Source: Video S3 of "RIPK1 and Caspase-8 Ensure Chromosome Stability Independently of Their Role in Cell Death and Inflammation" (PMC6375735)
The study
The authors ask whether RIPK1 and Caspase-8, known from cell death and inflammation, have any role in mitosis, using knockouts, knockdown and drugs.

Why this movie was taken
It belongs to a set comparing mitosis under three treatments. Unsynchronised human HT1080 cells were pre-incubated for 2 h with 10 nM SiR-DNA (a far-red DNA dye, shown in grey), then treated, here probably with SM (SM-164, a SMAC mimetic that inhibits IAPs) plus RIPK1i (GSK'963, a RIPK1 kinase inhibitor). Spinning disc confocal, 40x, maximum projection, single panel. Stated timing: a frame every 6 min for 10 h; this does not fit the 179 frames, and the legend equates 90 frames with 5 h (about 3.3 min per frame), so the interval is uncertain. No scale given.

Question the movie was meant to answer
How long do cells spend in mitosis under this treatment, and how do their chromosomes look and behave during division?

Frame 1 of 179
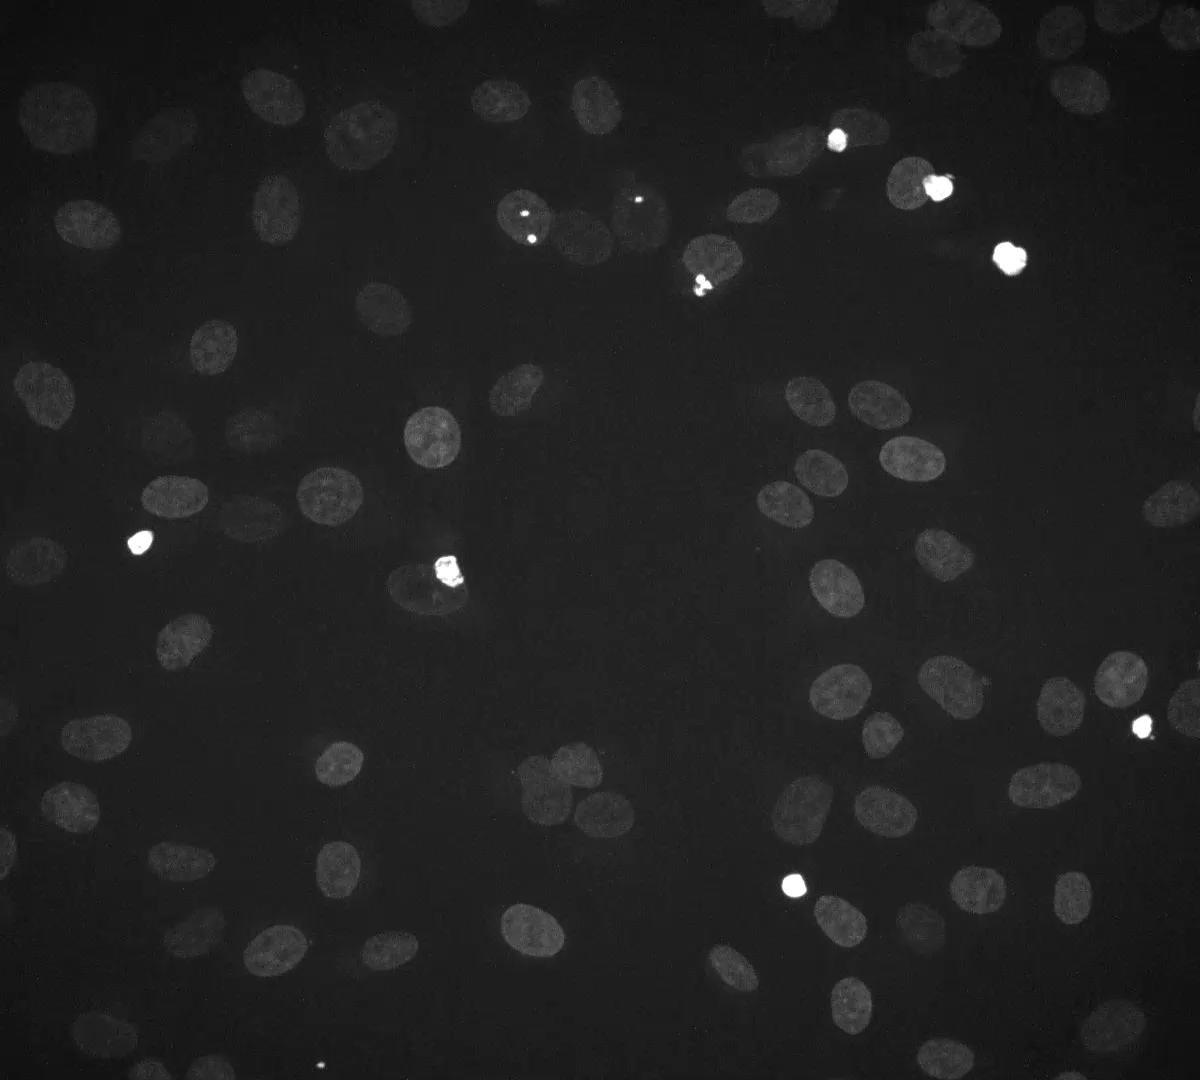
These are unsynchronised human HT1080 fibrosarcoma cells, seen only through their DNA: SiR-DNA binds the minor groove, so brightness reports how much DNA is packed into a given space. Each cell normally copies its chromosomes in interphase, condenses them, aligns them on a spindle, and separates them only once the spindle checkpoint is satisfied, typically within about an hour. The probable treatment perturbs this in two ways. In other work, SMAC mimetics deplete cIAPs, so RIPK1 loses ubiquitin and can assemble with FADD and Caspase-8; GSK'963 blocks RIPK1's kinase activity but need not remove its scaffold role. The film asks whether that changes mitotic duration or chromosome segregation.

At the start, nearly all cells are in interphase, with smooth oval nuclei, finely mottled chromatin and darker patches that are probably nucleoli. Brightness and size differ between nuclei, probably reflecting DNA content, dye uptake and focal depth together. I see no clear metaphase plate or anaphase pair. The few intensely bright, compact or fragmented bodies are most likely pyknotic remnants of dead cells, some lying against or over living nuclei. The textured one touching a large, faint nucleus could instead be condensed mitotic chromosomes; later frames should decide. Deaths this early cannot be pinned on the drugs.

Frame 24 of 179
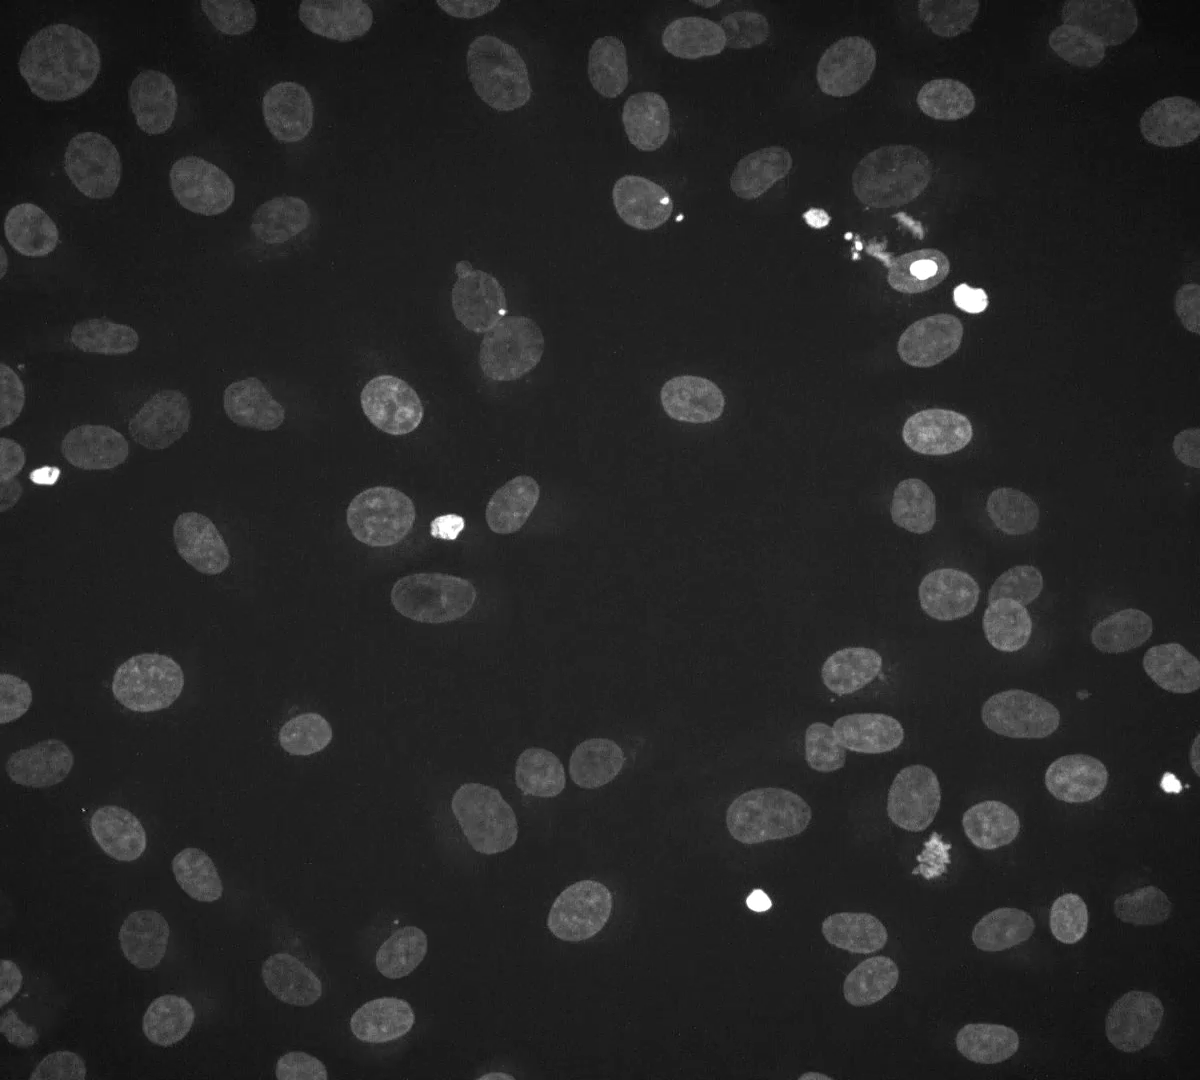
Two cells have entered mitosis, so the cell cycle engine still runs under this treatment. Beside the dead-cell debris, a cell with a smooth interphase nucleus at frame 16 took on prophase texture by 17–19, had condensed, scattered chromosomes by frame 20, and now shows two parallel chromosome plates. This is anaphase: its checkpoint was satisfied and APC/C presumably let separase cut cohesin. No bridge or lagging chromosome is obvious, though debris hides part of the view. From envelope breakdown to anaphase took only 4–5 frames, about 13–16 or 24–30 minutes depending on the interval, with no sign of arrest.

The second cell, near the isolated pyknotic body, lost its intact nuclear outline at about the same time. Its chromosomes had gathered into a ragged plate by 22–23 and are still unseparated, so it is in a rough metaphase.

The textured body I left open in frame 1 is a dead remnant: it stayed compact and parted from the large faint nucleus, which remains in interphase. Another remnant travels with a living nucleus, so that cell has perhaps engulfed it, but a projection cannot exclude overlap. I see no clear new death.

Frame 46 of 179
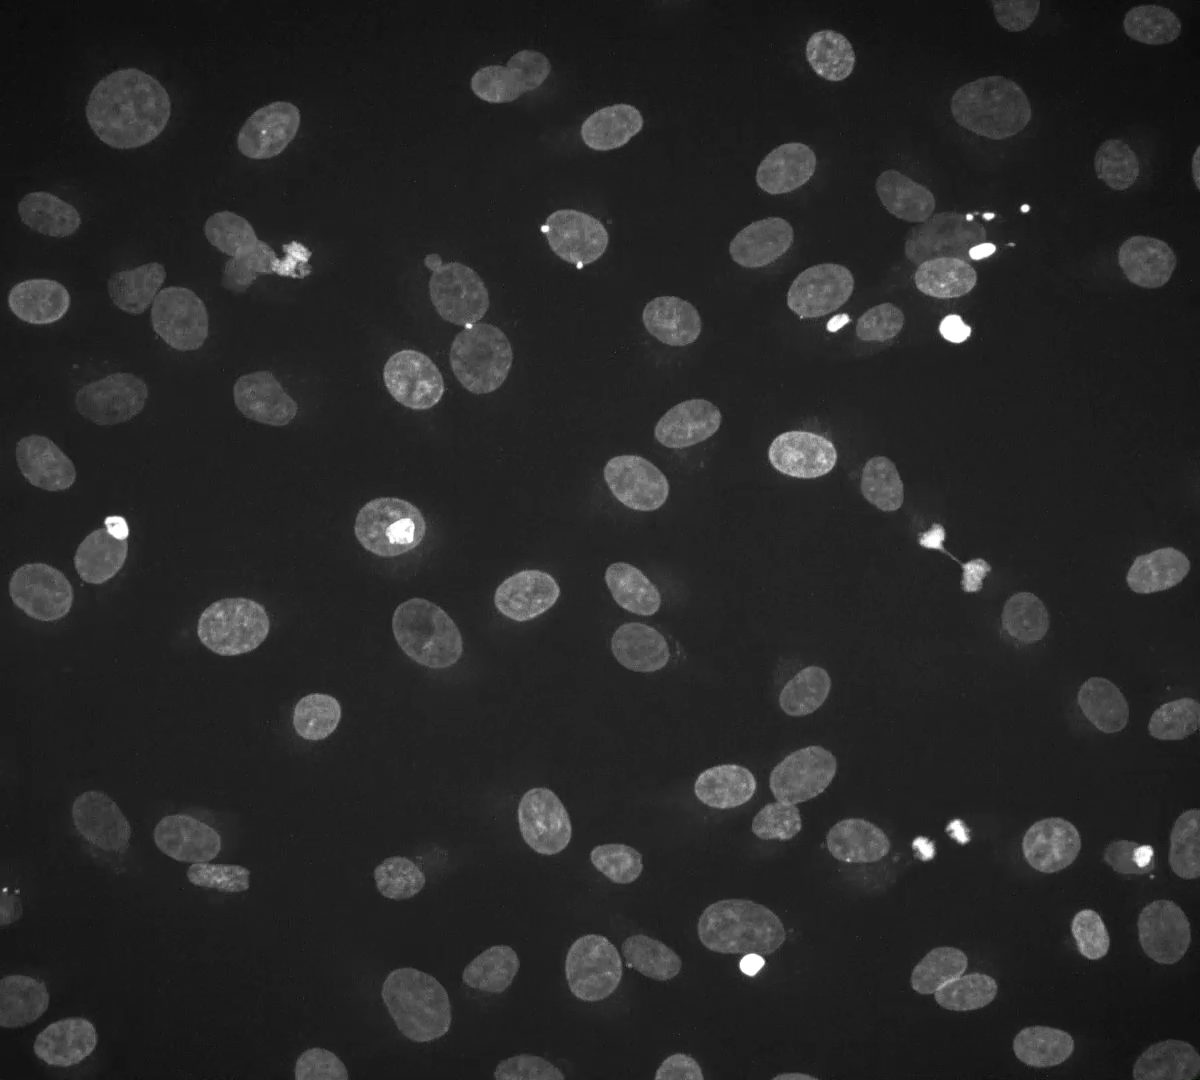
Cells keep entering and finishing mitosis without visible arrest, but one now fails to separate its DNA cleanly. The cell in the open area was condensing at frame 39, had scattered chromosomes at 42, and was pulling apart at 45 with a thick neck of DNA, which is now a thin chromatin bridge between two daughter masses. Its checkpoint must have been satisfied, because anaphase has gone ahead. The thread is probably a fused chromosome or incompletely untangled sister DNA, neither of which the checkpoint senses. HT1080 is a tumour line, so one bridge cannot be assigned to the drugs.

Another cell, condensed since about 38, separated at 45 and is now two compact masses with no visible bridge, after about 7 frames (23 or 42 minutes). Two others passed through anaphase by frame 35; the one in prophase at 28 had separated by 33, about 5 frames, or 16 or 30 minutes. Both cells that were mitotic at frame 24 had re-formed paired, decondensing nuclei by 28–31. A further cell near a recent division lost its nuclear outline at about 45 and is in early mitosis.

I see no clear new death. The remnant I thought engulfed has shifted to its nucleus's edge, so that remains open.

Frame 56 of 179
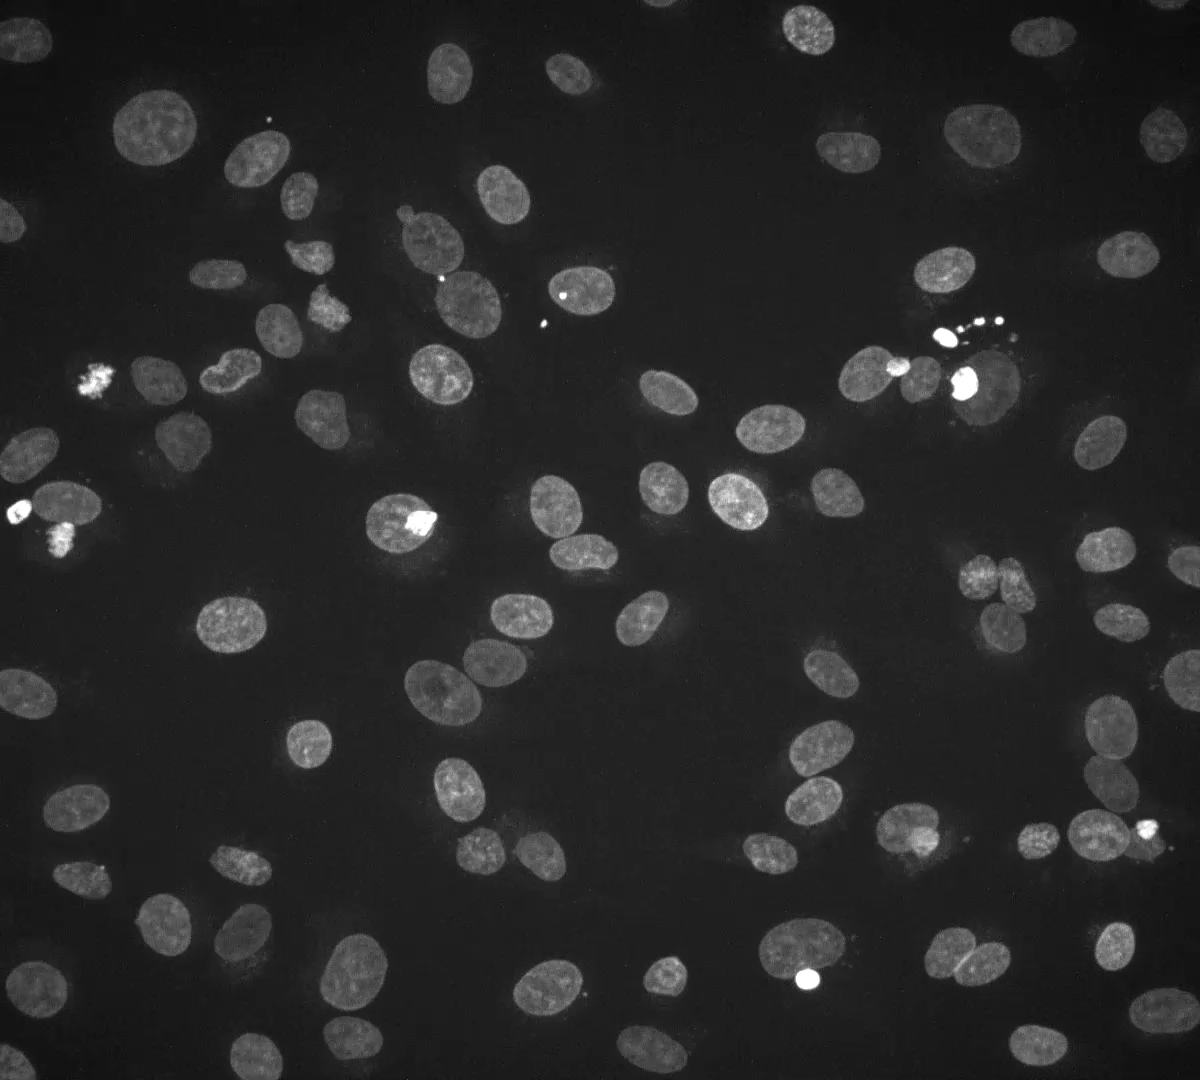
The bridged cell has completed its division despite the segregation error. Its daughters drew back together and decondensed, and by frame 51 no thread was visible. The bridge may have been resolved, snapped or become too decondensed to see, so whether DNA was damaged is unknown.

The early mitotic cell of frame 46 went through anaphase at about frame 51, its separating masses briefly joined by a bright neck; by 53 they were apart, and now they form two irregular nuclei. That takes roughly 5 frames from obvious condensation, about 16 or 30 minutes, so its checkpoint was satisfied promptly. The other recent pair is also decondensing, well separated.

Two further cells have entered mitosis: one condensed by 51, the other showed prophase-like texture then and condensed by 53. Both still have ragged, unseparated chromosomes, too recent to call delayed.

One interphase nucleus still carries a small DNA body, a bleb or micronucleus, whose origin was not captured. I see no clear new death.

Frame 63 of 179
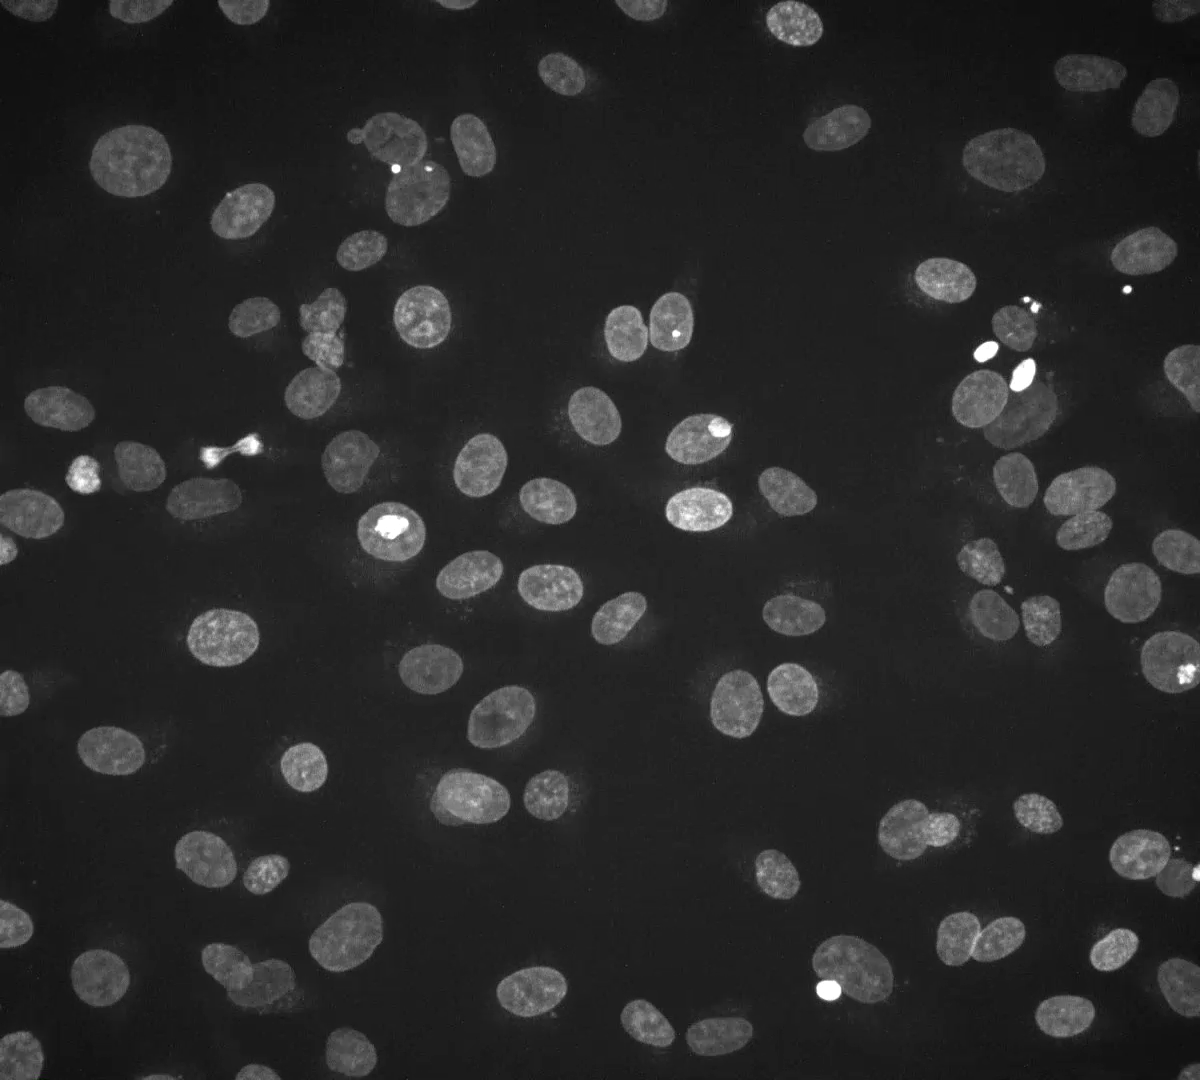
Two more cells have started anaphase with chromatin still stretched between the separating halves, and in one of them segregation fails. The early-mitotic cell at the field edge, condensed since 52, pulled into two masses joined by broad chromatin at 57, so its checkpoint was satisfied after about 5 frames (16 or 30 minutes). At 58 its DNA was a three-armed figure, and from 59 a single lobed mass, partly out of view. Its sister chromatids were probably linked along much of their length; a multipolar spindle could also give three arms. In other cell lines, SiR-DNA plus imaging light causes such bulk bridges (PMC10509460), so the drugs need not be responsible.

Next to the earlier early-mitotic cell, a nucleus with a bright rim and a deep fold at frame 56 was condensed at 57, formed a plate, and is now two compact masses joined by a thin thread. About 6 frames, 20 or 36 minutes, is no checkpoint arrest. The thread may be a still-entangled chromosome or a brief neck like the one at frame 51.

Its neighbour, condensed since about 51, tightened by 58 and is now a compact, softer mass with no visible sister. It may be delayed or dying, or its daughters may be hidden in the projection.

The daughters of the necked division are still lobed and touching.

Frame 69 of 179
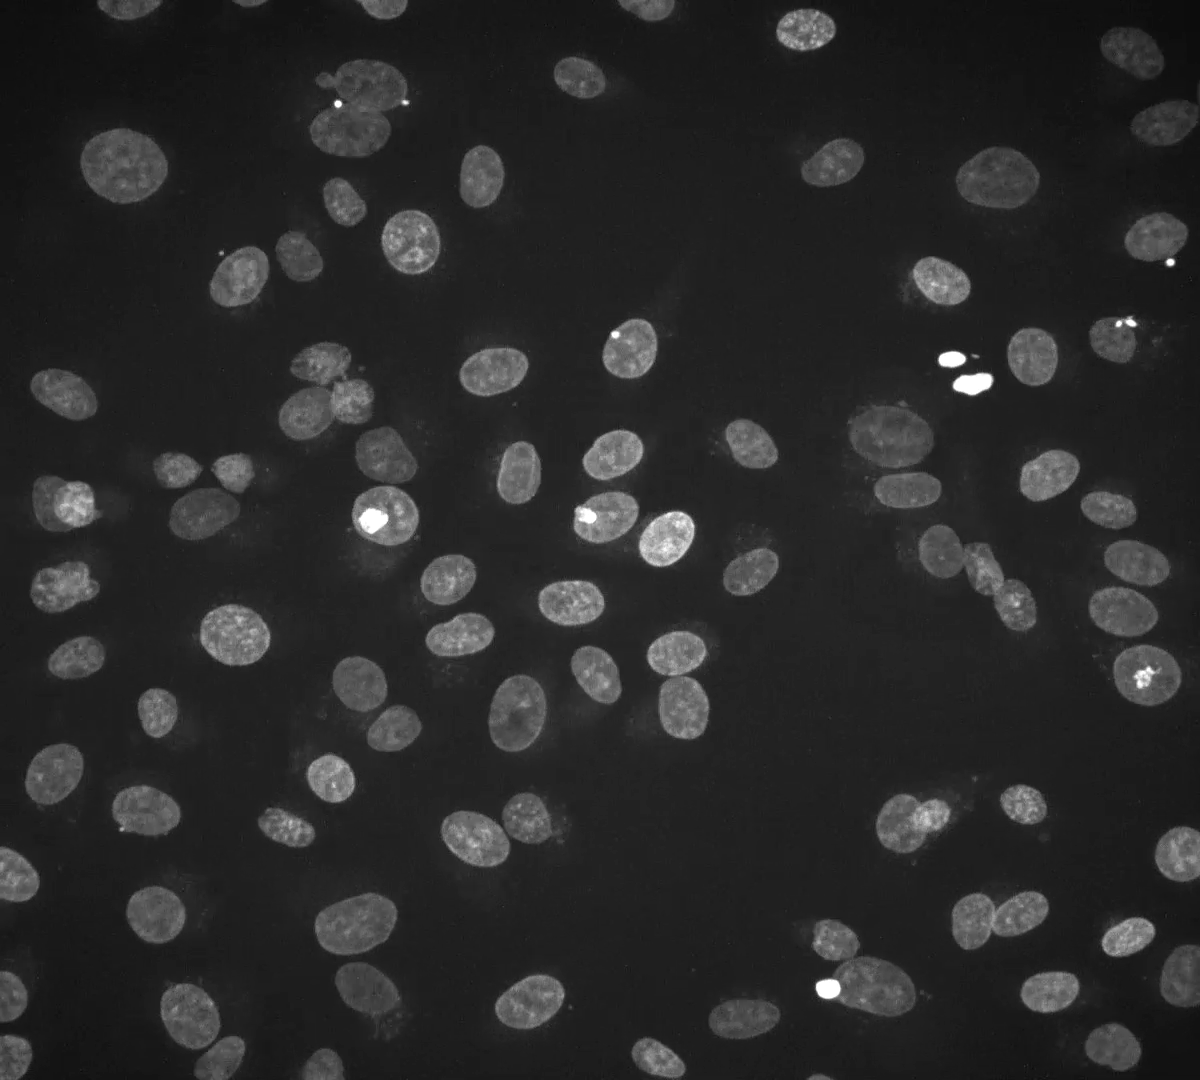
The cells that were dividing are now leaving mitosis, and I see no new entry. In the threaded pair, the link was gone or too faint to see by about frame 65. The two daughters moved apart and dimmed into small, mottled nuclei, presumably as Cdk1 activity fell and chromatin decondensed. This favours a transient link, though a cut or ultrafine bridge would look the same.

The edge cell, whose anaphase was blocked by broad bridging chromatin at 57, has come back into view as one multi-lobed nucleus. By 68 it carries about as much DNA signal as the nucleus did before mitosis, so it has probably kept both chromosome sets after the masses recoiled together.

The doubtful neighbour has not collapsed into a dead remnant: its mass expanded from frame 65 and is now a textured nucleus overlapping a dimmer one. That weakens death and supports mitotic exit, but with no sister clearly identified I cannot tell normal division from failed segregation.

The necked division's daughters are rounding up. One remnant circles its migrating nucleus without leaving it, consistent with engulfment or adhesion; another, briefly over a nucleus, has separated. I see no new death.

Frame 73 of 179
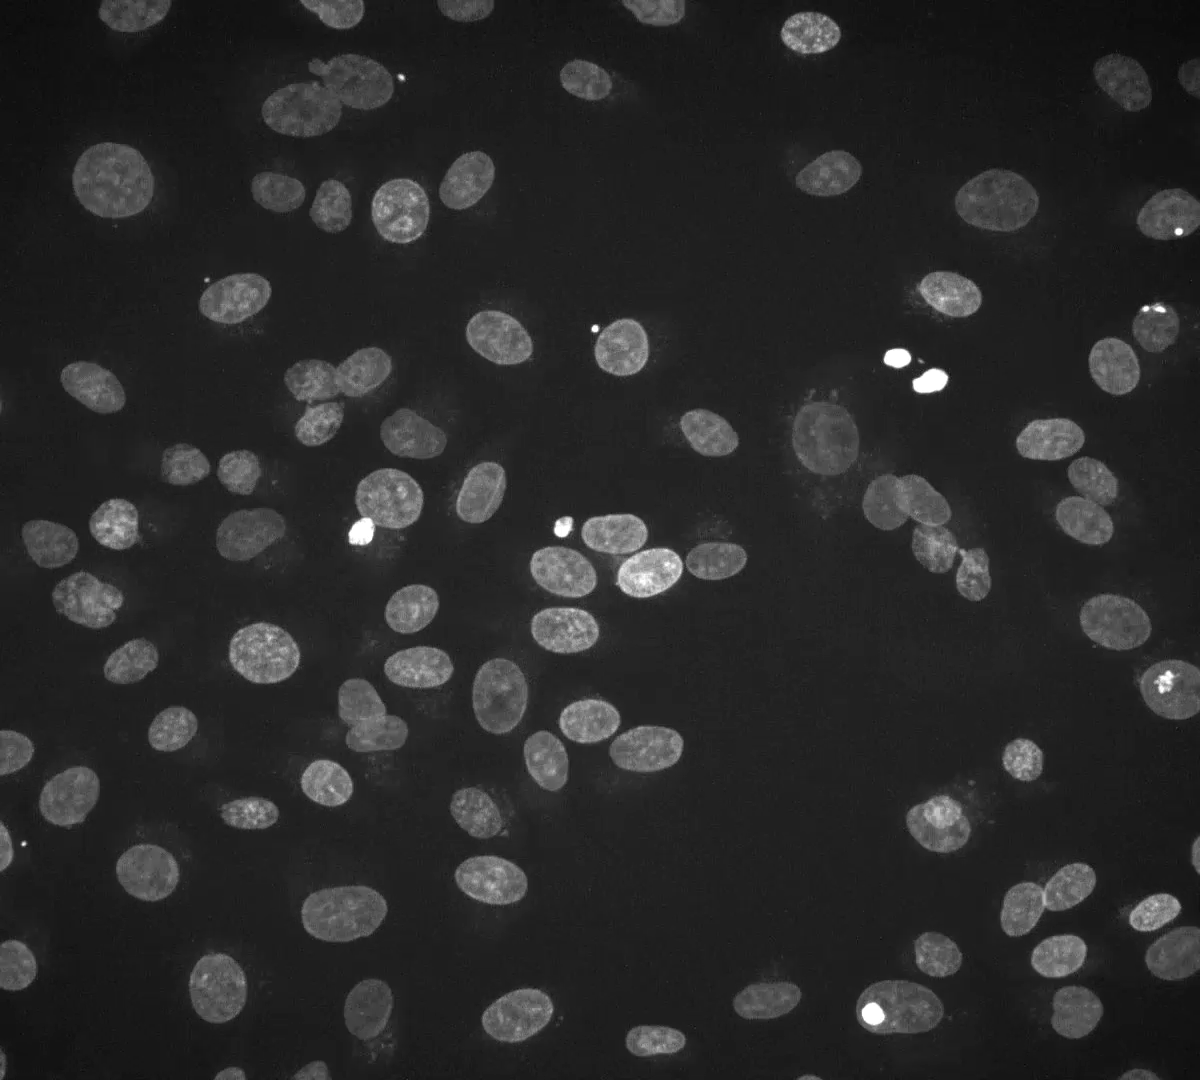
No cell visibly enters or leaves mitosis over these four frames (about 13 or 24 minutes). With so few cells and so short a window, this lull says little about an entry block. The threaded pair remains two separate, small, mottled nuclei, with no sign of re-fusion.

Its doubtful neighbour has moved clear of the dim, smooth nucleus. That dimmer one is unlikely to be its sister, since new daughters usually match in brightness and texture. The textured nucleus carries about 1.2 times the DNA signal it had before mitosis and about twice that of either threaded daughter, and it is larger than they are. A single daughter should hold roughly half, so this cell has probably kept both chromosome sets, a failed segregation or cytokinesis. The edge nucleus is still deeply lobed.

Elsewhere, interphase cells migrate past one another, and the necked division's daughters are re-sorted around a smooth nucleus. Between two mottled, probably sister, nuclei, one tapers to a point toward the other; this could be residual chromatin or mechanical squeezing.

A central remnant separates from its nucleus by frame 72, so it was probably overlying or attached rather than firmly engulfed. I see no clear new death.

